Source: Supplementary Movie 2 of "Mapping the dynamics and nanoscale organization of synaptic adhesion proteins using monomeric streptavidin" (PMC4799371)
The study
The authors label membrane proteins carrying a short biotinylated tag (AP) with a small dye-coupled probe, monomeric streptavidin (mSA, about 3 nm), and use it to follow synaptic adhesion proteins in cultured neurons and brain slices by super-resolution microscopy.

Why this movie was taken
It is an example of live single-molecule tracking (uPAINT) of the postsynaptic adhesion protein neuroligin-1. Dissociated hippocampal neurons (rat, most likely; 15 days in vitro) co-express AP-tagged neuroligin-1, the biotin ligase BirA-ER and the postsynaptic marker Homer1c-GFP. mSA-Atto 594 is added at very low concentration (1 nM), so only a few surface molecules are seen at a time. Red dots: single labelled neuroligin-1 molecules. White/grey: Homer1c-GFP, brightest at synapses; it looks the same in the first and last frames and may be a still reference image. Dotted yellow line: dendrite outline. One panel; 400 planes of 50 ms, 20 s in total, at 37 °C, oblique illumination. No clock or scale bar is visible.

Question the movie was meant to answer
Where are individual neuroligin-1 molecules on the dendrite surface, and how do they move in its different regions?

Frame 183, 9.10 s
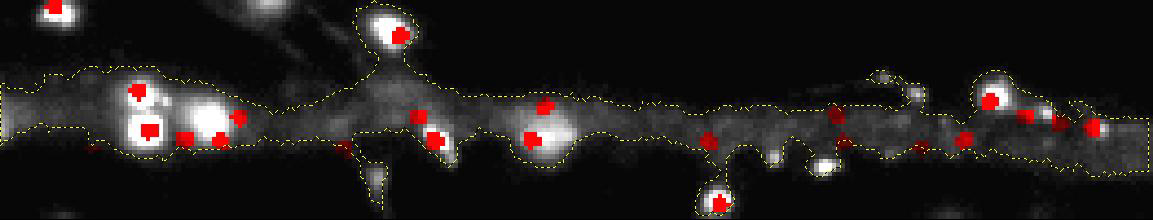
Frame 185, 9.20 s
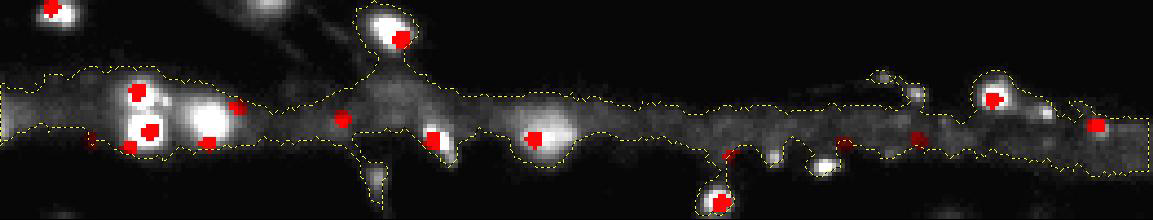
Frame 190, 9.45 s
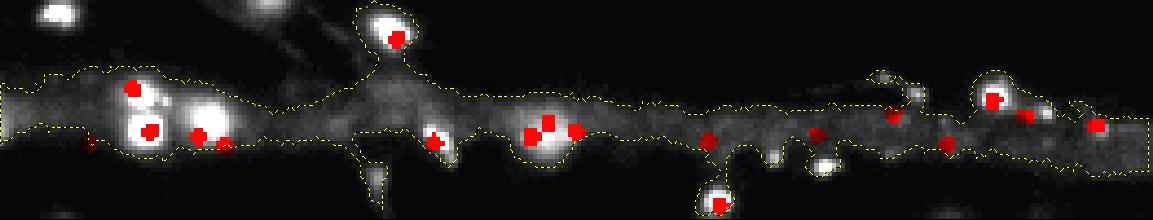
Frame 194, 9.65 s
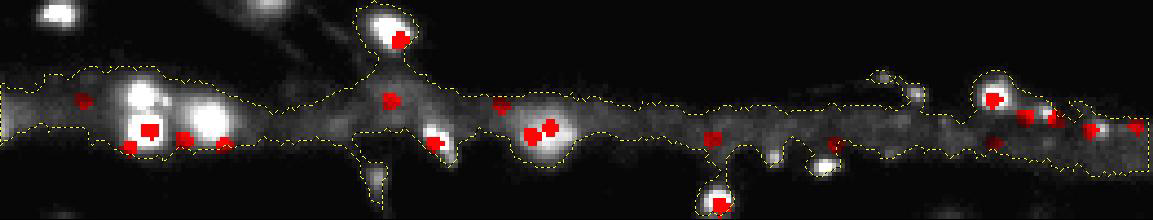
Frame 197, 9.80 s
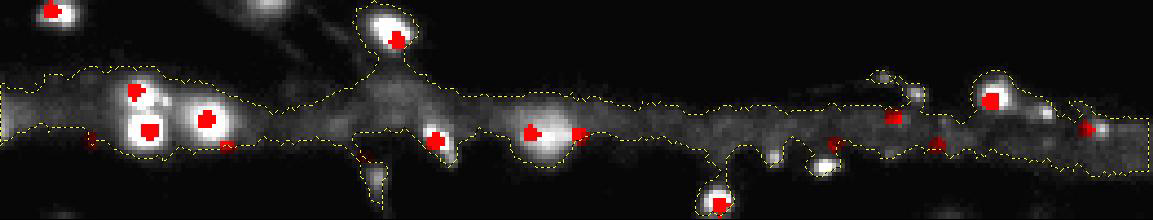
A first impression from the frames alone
Lasting neuroligin-1 stop at a spine-neck entrance, switched on mid-movie, while the head stays filled. Seen: no sampled frame before 9.10 s shows a detection on the near side of the neck base. From 9.10 s it recurs at nearly one place, and it is present in almost every sampled frame from 13.05 to 20.00 s. A second place across the neck flashes through the whole movie (4.00, 5.70, 7.40, 9.20, 10.80, 13.10, 14.30, 18.85 s). Both are on together at 13.10, 14.30 and 18.85 s, so a single molecule cannot explain them. No passage into the head is visible. There is no obvious bright Homer1c here. Established: spine necks can slow membrane diffusion, and endocytic zones or small scaffolds can hold proteins. Inference: the neck entrance may be a waiting or removal site, distinct from the synaptic trap. A stuck probe could also produce the single steady site, but explains a flanking pair less well.

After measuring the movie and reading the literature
Neuroligin-1 parks beside one spine neck
One or a few neuroligin-1 molecules settled partway through the movie at a fixed spot beside one spine's neck and were seen there, on and off, until the end, but long stops also occur elsewhere on the shaft, so a special neck-entrance trap is only hinted at.

The claim of a waiting site at the neck entrance needs three tests that cannot be run here: many spines marked blind, a marker of the neck base, and a freely diffusing control. What follows rests on one spine in one recording.

Neuroligin-1 moves in the dendrite membrane and is held at synapses. The first reader saw it also stop at the foot of a spine. Measured over every frame, this is real. The near side of the neck base has no detection in 176 frames; detections start at 8.80 s, intermittently, and from 12.75 s fill 121 of 146 frames. Steps there resemble those in the spine head (0.65 and 0.72 px rms) and are smaller than for mobile shaft detections (1.98 px). Across the neck a second place flashes in 36 frames, nearly always singly. Both are on in nine frames, with 11.5 expected by chance. One hopping molecule is excluded, but nothing links the pair.

Is the neck entrance special? Five of eight lasting shaft sites lie away from the marked bases, and 18 flickering places were found. Across eight hand-marked bases, recurrent places are about twice as frequent as expected (10 of 36 within 5 px, p=0.007-0.016; without this spine p=0.026). But p rises to 0.22 with a stricter threshold, lasting stops alone give p=0.077 or more, and two bases are almost empty. This is a hint.

Movie 6 is the same recording with neurexin-1β added. It shows no recurrent labelled neurexin at the stop; unlabelled neurexin remains possible. It is not a repeat. The display also misleads: detections are tinted by the Homer image, so those off the cell are hidden and the right place is clipped. Sticking to glass cannot be judged from the movie, though the paper's controls show little non-specific labelling.

The paper already shows the ordinary version. Slow molecules dot the shaft, compact spots lie off Homer puncta, and slow trajectories outside synapses are plotted, without a neck map in what I read. The same group later reports about 20% immobile molecules and names endocytosis, cytoskeletal anchoring and non-specific binding. Septins and actin patches at spine bases hinder other cargo.

Best reading: an ordinary extrasynaptic stop beside a neck (about 70%). A neck-base trap remains possible (about 15%). The cause of holding is untested.

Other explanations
1. Neck-base trap (septin, actin patch, endocytic zone), about 15%. The tests it needs most, a neck-base marker and many blinded spines, cannot be run here. For: 10 of 36 recurrent shaft sites lie within 5 px of 8 spine bases, p=0.007 (contour null) or 0.016 (depth-matched null); without this spine 8 against 3.75, p=0.026. Against: bases marked by hand on one dendrite, tests uncorrected; with the strictest site threshold p is 0.22, 0.067 and 0.014 at 4, 5 and 6 px; without this spine p=0.08 at 4 px; lasting stops alone 3 of 8, p=0.077 at 5 px and 0.15-0.19 at 4 and 6 px. By count, 3 of 8 bases have no recurrent site within 5 px or 6 px apart from one, and two have only 0.02-0.03 detections per px. Some marked bases adjoin small Homer puncta that may be synapses.
2. Non-specific probe on cell or glass, about 10%. For: the display hides off-cell detections, so a glass background cannot be measured; the free-biotin test was not done on neurons here. Against: labelling nearly absent without BirA-ER or with HA-Nlg1 (Supp. Fig. 2).
3. Contact with an unlabelled axon, about 5%. For: endogenous neurexin is unseen. Against: no bright Homer and no recurrent green at the site (0-4 isolated counts in 401 frames, excluding constant outline pixels).
4. One molecule hopping across the neck: excluded by 9 double-on frames, unless one emitter was drawn twice.
5. Whole-field focus change or drift: unlikely.

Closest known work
Nearest: PMC9083120 (passages opened): same lab, protein and probe; about 20% immobile NLGN1, attributed to endocytosis, cytoskeleton or non-specific binding, placed randomly in the model. Same: immobile molecules. Left as new: only the neck-side position of one site and its partway onset.
PMC4262254 (passages opened): septin-7 at spine bases slows AMPA receptors and other membrane proteins. Same place; a barrier for other proteins, not a stopped Nlg1.
PMC4739495 (passages opened): synaptopodin-linked actin and neck geometry slow mGluR5. Different protein, inside the neck.
PMC6669925 (passages opened): actin patches, about 23% at spine bases, stall lysosomes. Organelles, not surface protein.
PMC9842668 (passages opened): mGluR5 transiently confined in perisynaptic nanodomains. Different protein and place.
PMC8813055 (passages opened): endocytic zones close to the PSD, distinct from shaft clathrin structures. A possible holder; not about Nlg1.
PMC6162332 (opened by keyword): nothing relevant found. PMC9084894: listed in search only, not opened.

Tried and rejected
Global causes (drift, brightness jump, repeated frames): not supported. One emitter hopping: rejected by double-on frames. Labelled neurexin holding the molecule: none seen in Movie 6. Movie 6 as a repeat: rejected, same recording. The raw right-box count in a check was contaminated by the left spot's edge; the corrected 36 frames are used. Neck-base enrichment with two nulls and several radii and thresholds: modest and unstable. First attempt to analyse Movie 6 ran out of memory. Movie 1: bound probe falls after biotin (about 160-180 spots to about 70), but no spines.

